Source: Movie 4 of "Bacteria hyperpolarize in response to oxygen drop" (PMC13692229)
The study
The authors change the oxygen supplied to bacteria under the microscope and follow membrane potential, growth and related physiology.

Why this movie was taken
It accompanies membrane-potential imaging of whole colonies. One Bacillus subtilis biofilm (wild-type background with constitutive mScarlet, ThT dye present) on MSgg agarose at 30°C, imaged with a 4X objective. The movie starts about 18 h into the experiment. Oxygen alternates between 5% and air (21%) every 2 h, starting at 5%; the magenta label marks 5% O2. Grey level is the phase difference: each phase-contrast image minus the previous one, used as a measure of local change and growth. It is not fluorescence. Clock hh:mm, usable frames 0:30 to 6:00, apparently every 30 min. Scale bar 500 µm. Lettering looks stretched sideways, so the colony's oval shape may not be real.

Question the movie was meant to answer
How is growth-related change distributed across the colony, and does it vary over time as oxygen is switched?

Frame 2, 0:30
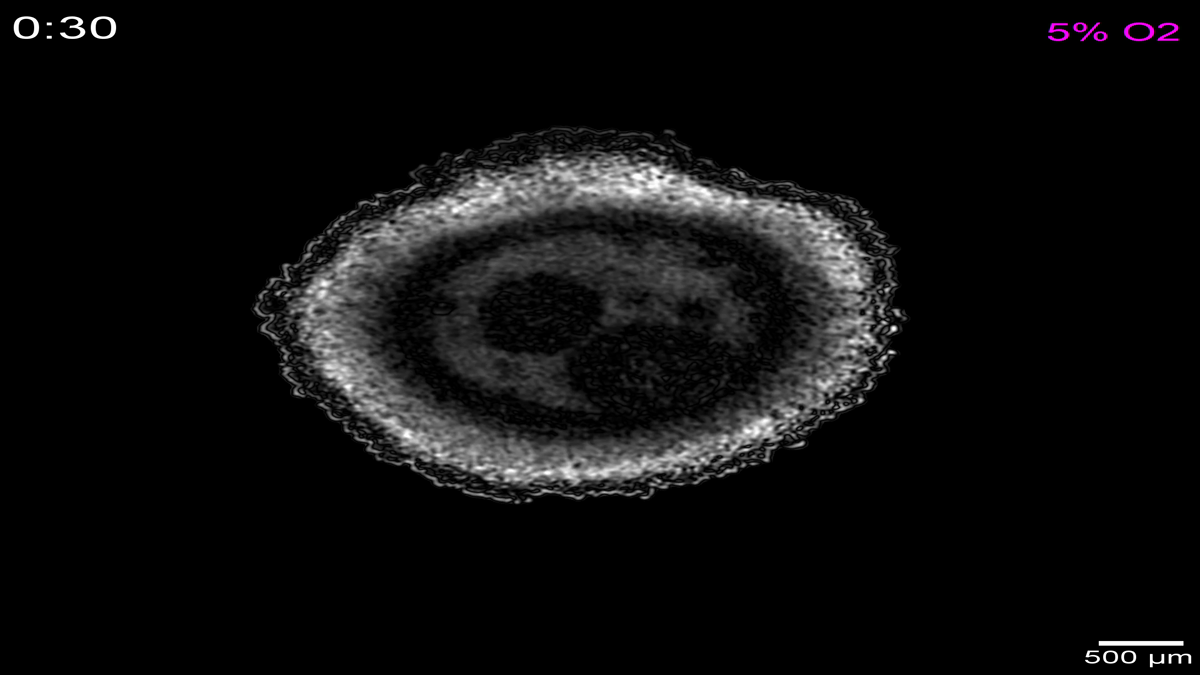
This Bacillus subtilis biofilm is a colony of cells held together in a matrix they secrete, fed by nutrients from the agarose below and by oxygen largely from the gas above. In such colonies, cells consume both faster than diffusion replaces them, so growth usually concentrates near the margin while crowded inner cells slow down, and some may sporulate. Oxygen is the terminal electron acceptor for the respiratory chain, which pumps protons out, sustaining the membrane potential and powering ATP synthesis. Switching between 5% oxygen and air therefore tests whether respiratory supply sets the pace of growth, and where.

About 18 h into the experiment and early in the first 5% period, the colony is still active, but unevenly. Its peripheral population changes most, in a broad continuous belt just inside a ragged rim, whose fine nested outlines probably record the advancing edge. Further in lies a quiet ring, then a moderately changing interior enclosing two nearly static patches, so activity does not simply fade toward the center. The belt probably reflects growth and thickening, though cell rearrangement would also alter phase contrast. If the difference is unsigned, the quiet ring could mark a crossover between brightening and darkening rather than dormant cells. Without an air period yet, no oxygen effect can be assigned.

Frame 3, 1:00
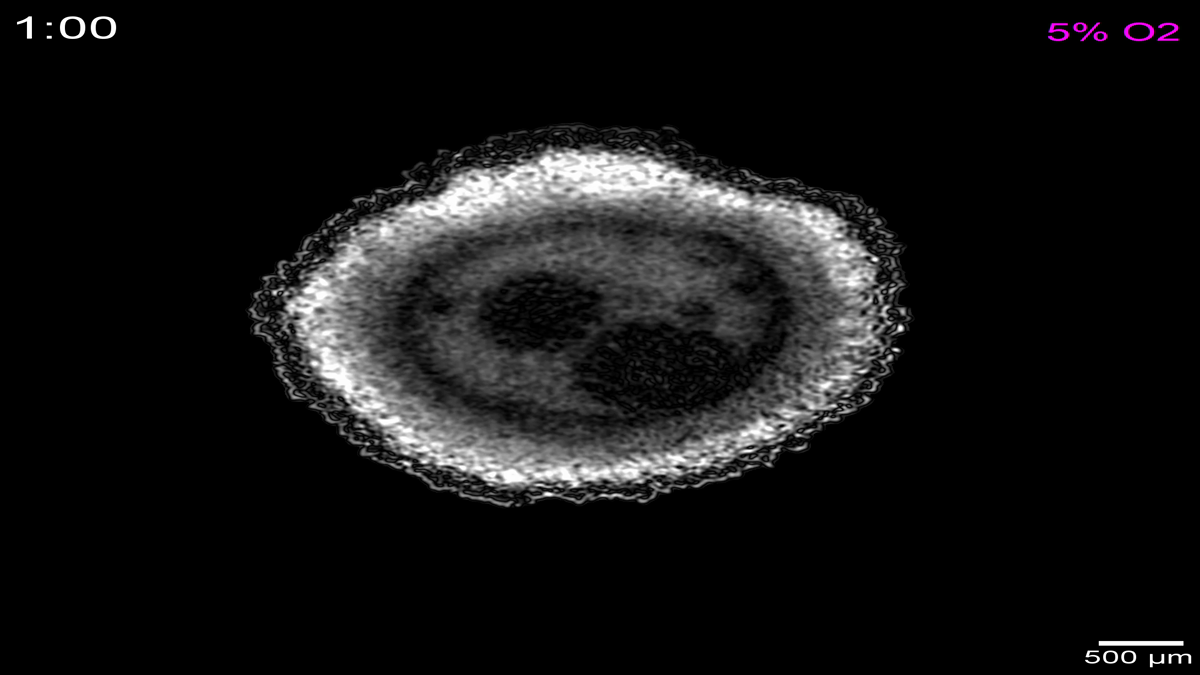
The biofilm's cells are changing faster than half an hour ago although oxygen is still held at 5%, so this level has not shut down growth-related activity. The rise is strongest in the outer part of the peripheral belt, where cells probably have the best access to oxygen and fresh nutrients, while the colony rim creeps only slightly outward. Much of the added change therefore probably reflects growth and thickening behind the edge, with matrix or packing changes also possible.

Cells on the belt's inner flank and in the interior are also more active, and the quiet ring has narrowed; that fits either recruitment of slow cells or a steeper crossover between brightening and darkening. The two central patches stay nearly static, so the increase is not uniform. Gradual adjustment to low oxygen, perhaps with high-affinity terminal oxidases, could explain the rise, but so could growth rhythms known from other B. subtilis biofilms.

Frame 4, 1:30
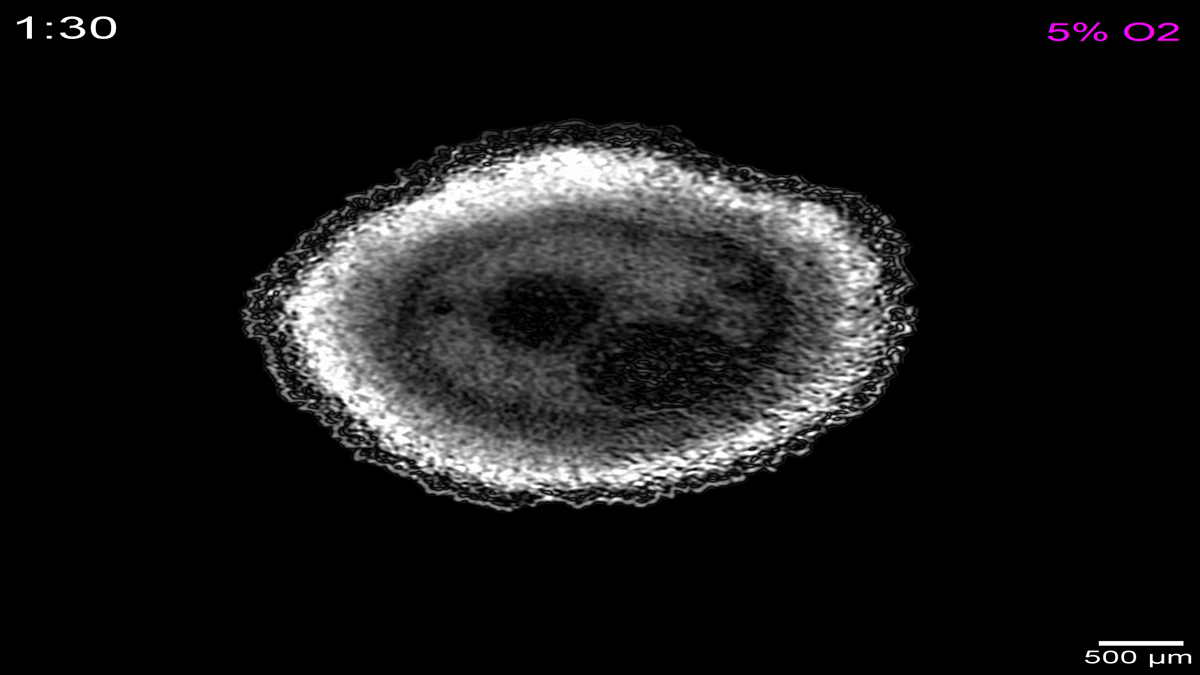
The peripheral cells are still speeding up near the end of the first 5% oxygen period, while the interior cells no longer are. The outer belt shows stronger, more continuous change, especially along flanks that were patchy at 1:00, and the rim has crept out by about 45 µm, slightly more than in the previous half hour. This probably means the best-supplied cells are still adding biomass behind the edge, so 5% oxygen can support sustained activity and even faster spreading there.

Further in, the moderately active zone holds steady, and the quiet ring is gaining activity and blending into its surroundings instead of simply narrowing. This weakens the idea of a sharpening crossover, though a crossover smeared across uneven tissue remains possible. Faster consumption by the outer cells could be limiting the interior, but oxygen and nutrients are not measured here. The two central patches remain nearly static. Because this divergence arose at constant oxygen, the coming switch to air must be judged against an already changing baseline.

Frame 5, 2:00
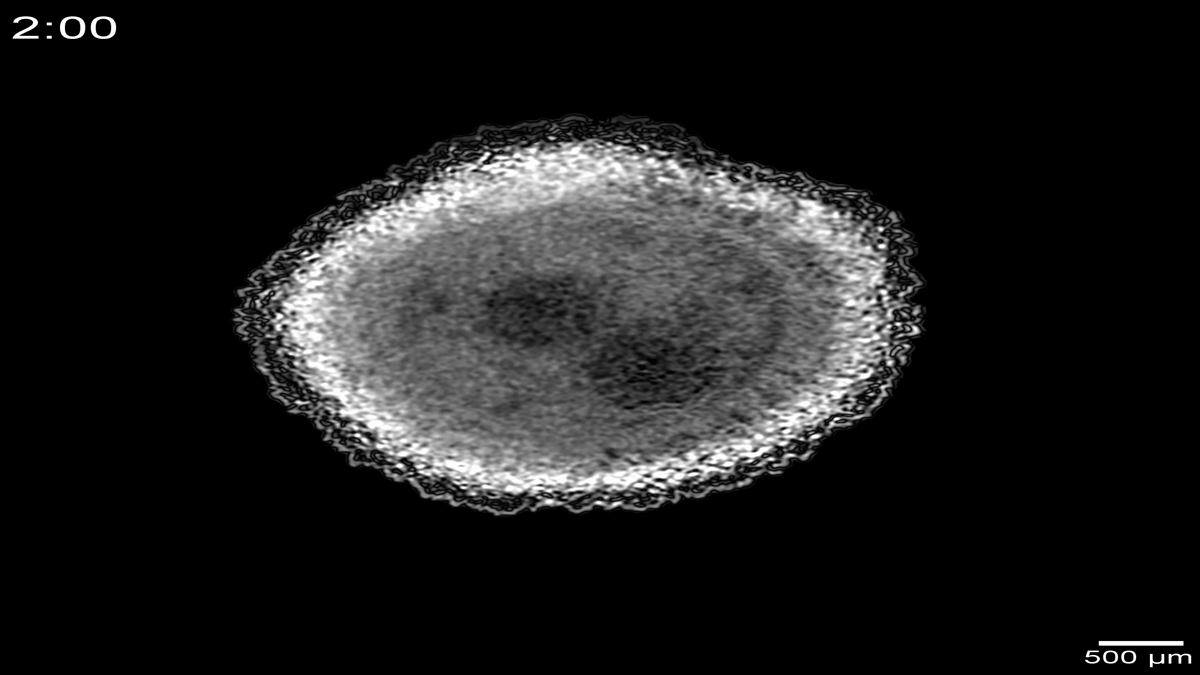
The interior cells become more active just as the 5% label disappears and air begins, while the peripheral belt eases only on its strongest flank. Change spreads almost evenly through the interior, erasing the quiet ring. The two central patches gain activity several-fold but remain the slowest regions. The belt's inner flank does not fade but merges into the rising interior, and the rim advances about 50 µm, continuing the acceleration that began at 5%.

This is what oxygen relief would predict: air should push oxygen deeper, letting starved inner cells respire and perhaps resume growth, which would support the earlier guess that supply limited them. The outer belt's lack of a gain could mean that growth there was not oxygen-limited, or that nutrients are being shared differently.

In the companion ThT recording of this colony, signal falls over the same half hour, most steeply in cells just behind the belt. Higher ThT is read as a more negative membrane potential [PMC12694845], so membrane physiology probably shifted too, and a focus or brightness step alone is a less likely explanation. Even so, the interior's rise could reflect cell volume or refractive changes rather than growth. Whether it persists in air will help separate these.

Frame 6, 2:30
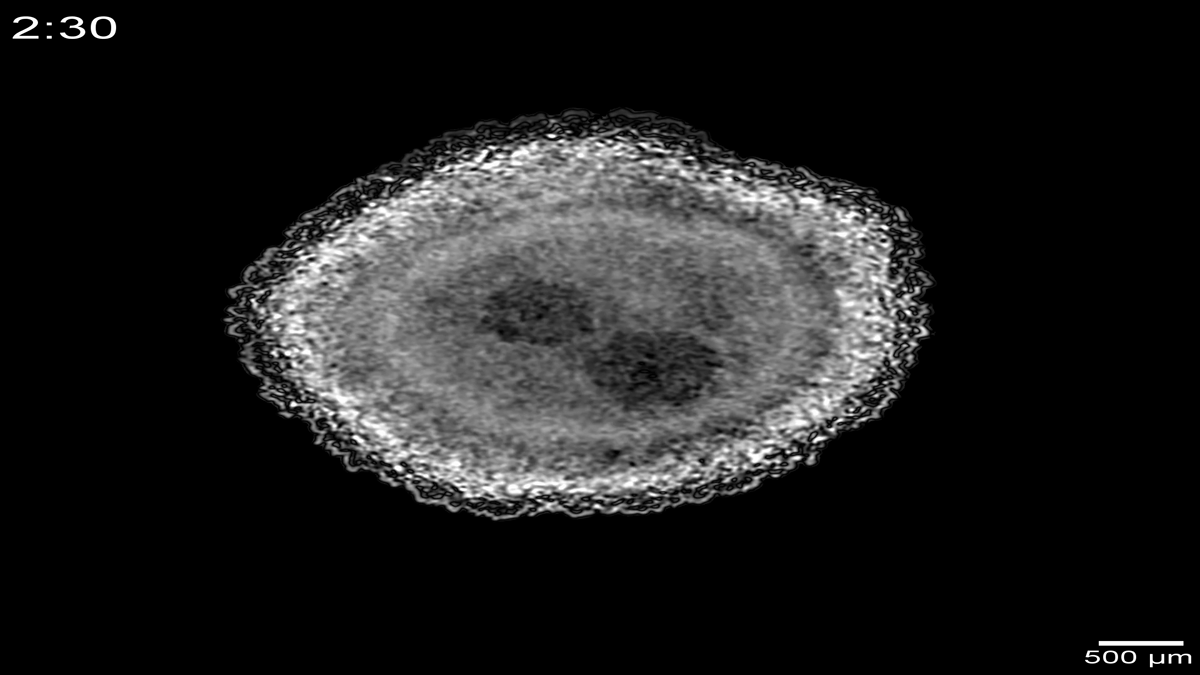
The interior cells become more active still after half an hour in air, while the peripheral cells slow further. The belt fades, especially on its inner flank, so more oxygen has not raised change where it was strongest. The rim still advances by about 50 µm, so expansion continues although change behind it has dropped.

Inside the belt a slightly quieter ring has returned, and within it a broad ring of cells now changes more than at 2:00, at more than twice its level late in the 5% period. The deepest cells also hold or exceed their 2:00 activity. Air may be reaching these cells and sustaining respiration there, while peripheral growth is limited by nutrients or held back by its own rhythm. The ringed layout recalls 0:30, but the interior is far more active and its ring lies about where the old quiet ring was, so the two states are not equivalent.

The two central patches stand out again with sharper edges because their surroundings have risen; neither has lost activity, and the smaller one has gained some. The response to air therefore lasts beyond the switch itself, which makes a single optical step less likely, although slow refractive or packing changes could still persist this long. The patches may hold starved, sporulating or still oxygen-limited cells.

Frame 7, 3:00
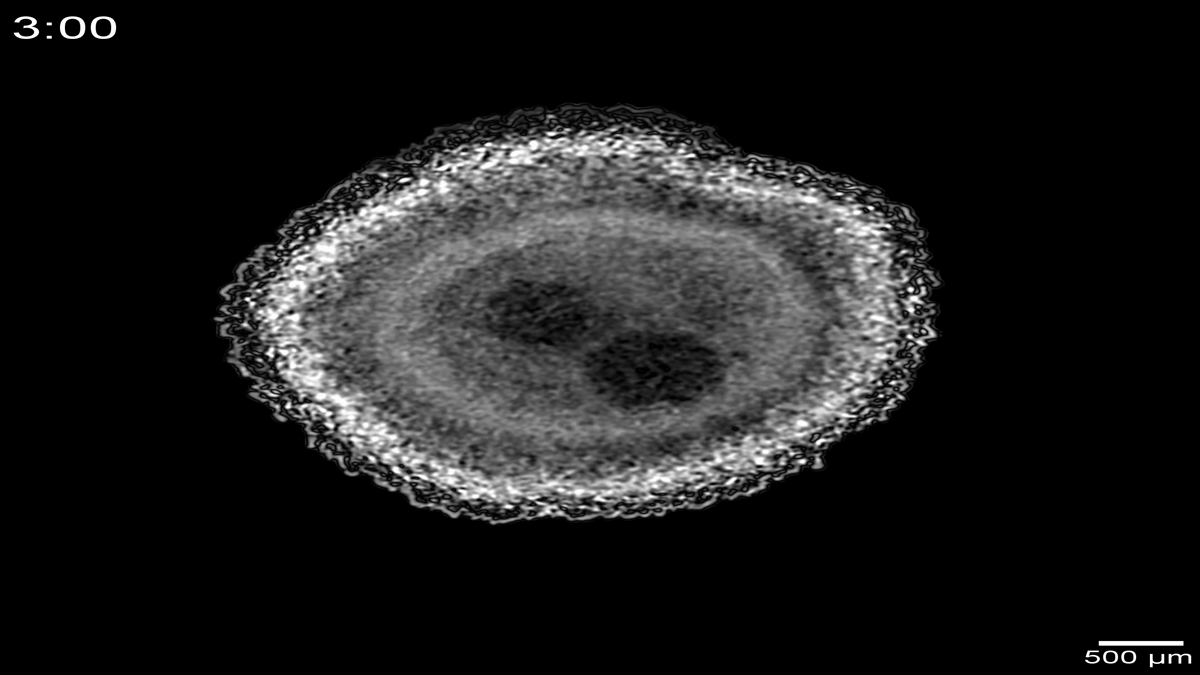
The biofilm's activity begins to retreat from its interior after an hour in air, while the outer belt stops weakening. The belt's outer part holds or slightly strengthens as its inner flank quiets, widening and deepening the ring behind it. The rim again advances by about 50 µm.

The inner band stays in place and remains more active than at 2:00, but the cells it encloses fade and both central patches darken. Most inner cells nevertheless still change more than they did late in the 5% period, so the response to air is declining rather than gone. Outer cells may be intercepting nutrients, or consumption may have risen to match the new oxygen supply; neither is measured here. A growth rhythm could also produce this pattern.

The persistent inner band, separated from the belt by a deepening minimum, also keeps open a crossover between brightening and darkening, so the quiet ring need not be dormant.

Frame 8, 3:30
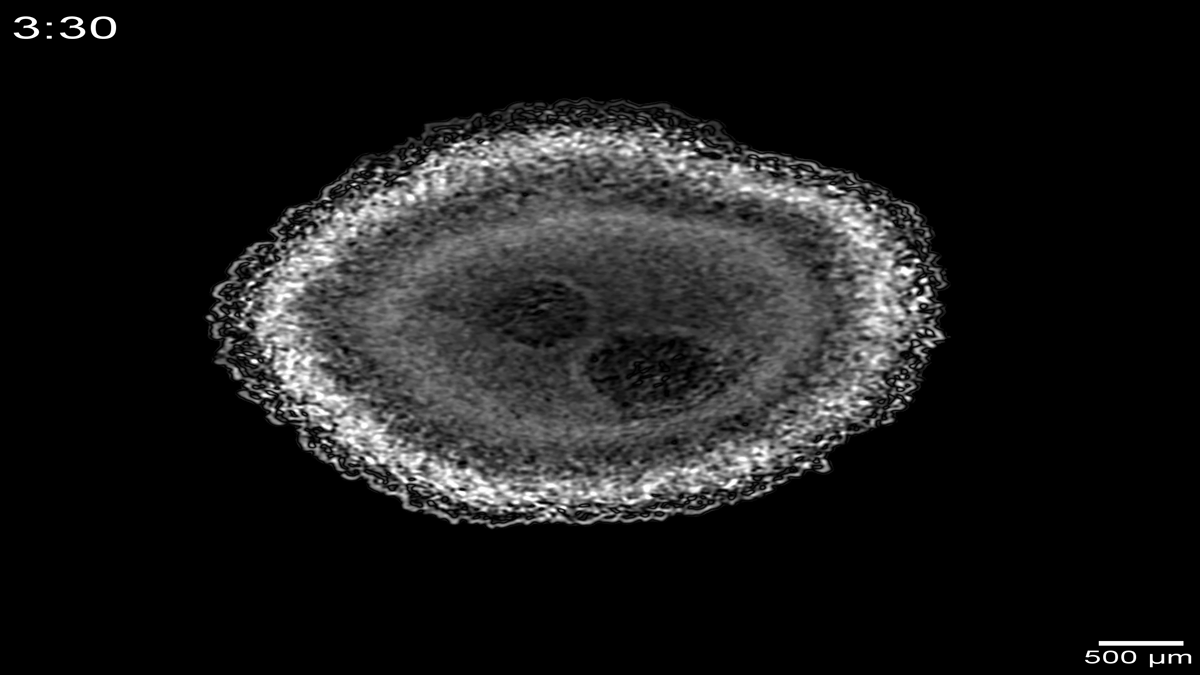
The biofilm's activity becomes still more peripheral after about an hour and a half in air, because the interior declines while the belt roughly holds. The inner band and the cells it encloses fade again; the band remains above its level late in the 5% period, but the deepest cells have fallen back to that level or below it. The rim advances about 43 µm, slightly less than in the previous half hours, so expansion is also starting to slow although air is still supplied. This decline at constant oxygen favors nutrient interception by outer cells, a growth rhythm, or slow adaptation over a direct effect of air. Late in the 5% period the balance also moved outward, but then because the belt rose, not because the interior fell.

The two central patches do not darken further overall. As their surroundings dim they stand out less, but they gain thin outlines and fine internal dark lines resembling those at the rim. Such lines would be expected where an unsigned difference passes through zero, so these cells may be shifting slightly between brightening and darkening, perhaps through small movements or packing changes, rather than resuming growth.

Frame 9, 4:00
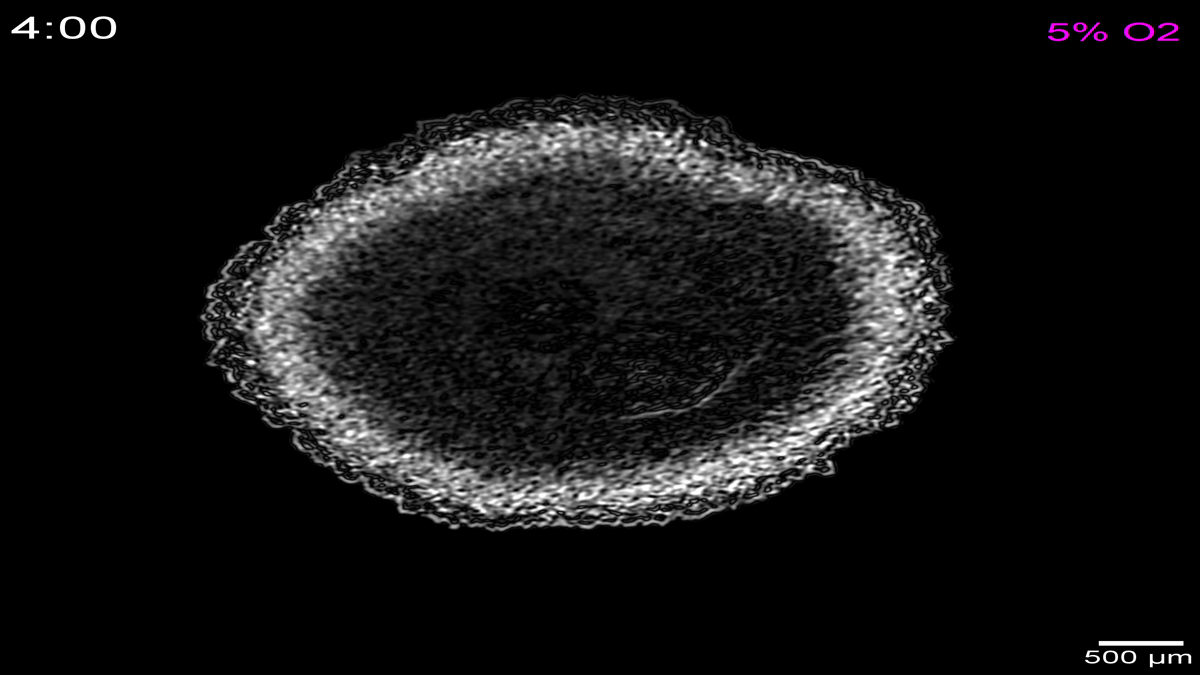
The interior cells become nearly static as the second 5% period begins, while the peripheral cells keep changing. The inner band disappears and the quiet ring merges into a broad, dim interior. The belt dims only modestly, and the rim advances about 36 µm, slowing further. Oxygen withdrawal would be expected to hit inner cells first, since outer cells probably intercept most of what remains. The interior rose at the switch to air and now falls, strengthening the case for an oxygen response there, although it was already fading in air.

Fine dark contours now spread through the interior, so its net optical change is close to zero; growth may have paused, or opposing changes around the switch may cancel. A simple colony-wide brightness step fits less well, because in the companion ThT recording the cells just behind the belt regain signal over the same half hour, while the outer cells lose some.

A thin bright arc along the larger patch's outer margin suggests a local boundary or fold shifted slightly, probably mechanically rather than through renewed growth.

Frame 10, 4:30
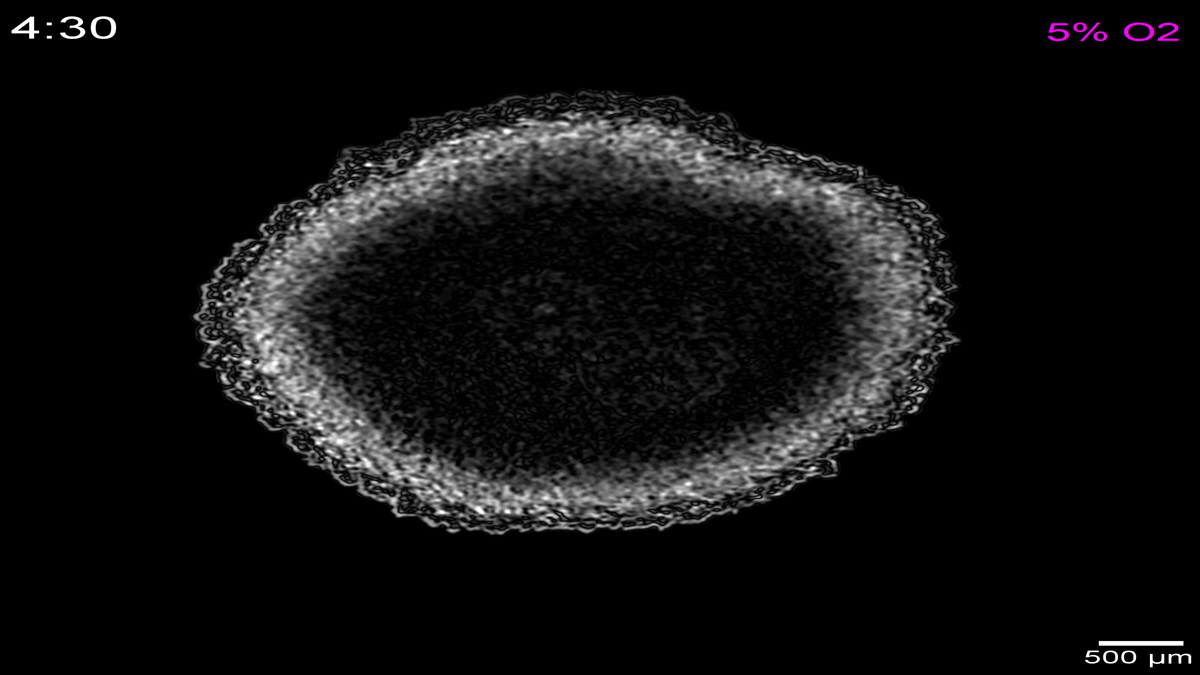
The biofilm's interior cells fall almost silent half an hour into 5% oxygen, and the peripheral cells also slow without stopping. The inner zone is now close to zero change almost throughout, so its dimness at 4:00 was not merely opposing changes cancelling around the switch. Inner cells have probably paused net growth as outer cells intercept scarce oxygen. Yet the interior was moderately active at 0:30 under the same 5%, so oxygen level alone does not set its state; aging, nutrient depletion or a growth rhythm may add to the effect.

The belt's peak weakens while its inner flank grades more smoothly into the interior, and the rim advances only about 32 µm, the smallest step so far and roughly two-thirds of the pace early in air. Outer cells therefore still support expansion, but more slowly. Because the slowing began before the switch, low oxygen may have deepened it rather than started it.

The thin arc has vanished, consistent with a brief mechanical shift. The central patches now change slightly more than their surroundings, mainly because those surroundings quieted, so this is weak evidence for renewed growth.

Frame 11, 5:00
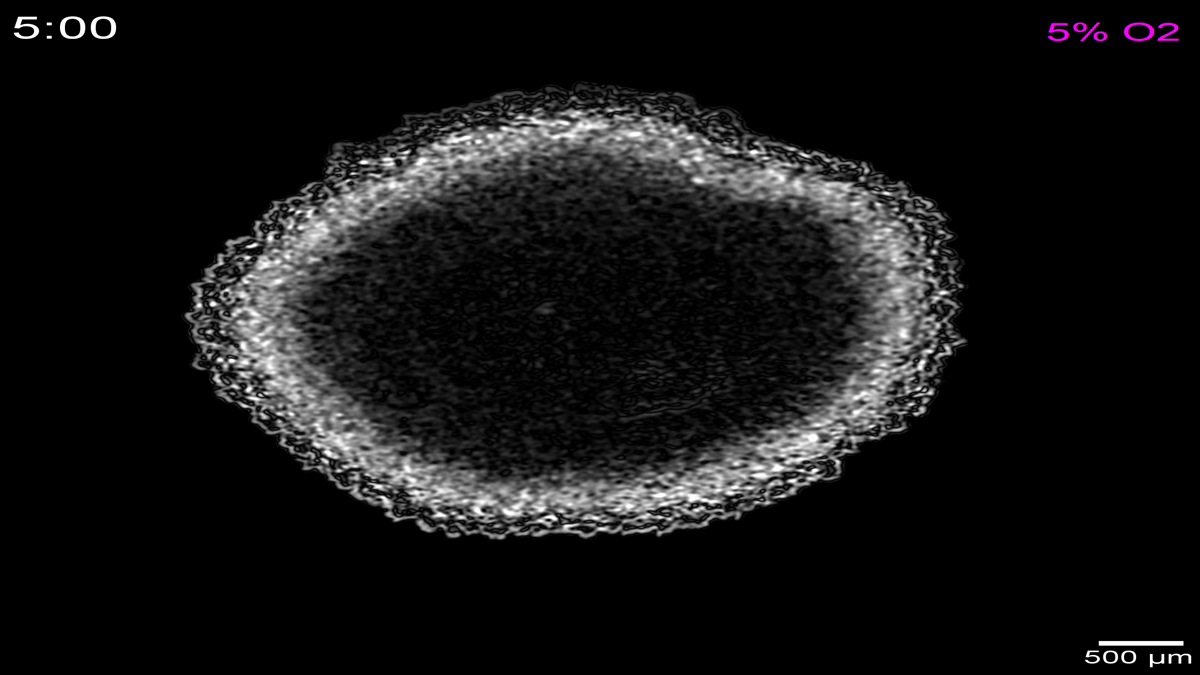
The biofilm's peripheral cells begin to speed up again an hour into the second 5% period, with oxygen unchanged. The belt brightens by about a fifth, most clearly along its outer part, and the rim advances about 43 µm, up from about 32 µm, so spreading recovers with it. A similar rise came at 1:00, also under steady 5%, so acceleration after an initial slowdown may be how outer cells adjust to scarce oxygen, perhaps by remodelling respiration, although no slowdown was seen before the earlier rise. A growth rhythm would fit equally well.

Interior cells nearest the belt also regain a trace of activity, while the deepest cells stay almost static. This graded return fits supply reaching the outer interior first, but it is far weaker than at 1:00, so aging or nutrient depletion probably still restrains these cells.

The central patches' slight excess shrinks to a small bright spot in the smaller patch and faint lines along the larger patch's outer margin. This does not look like growth spreading through them. The earlier arc was thus not a one-off; a fold there probably shifts intermittently.

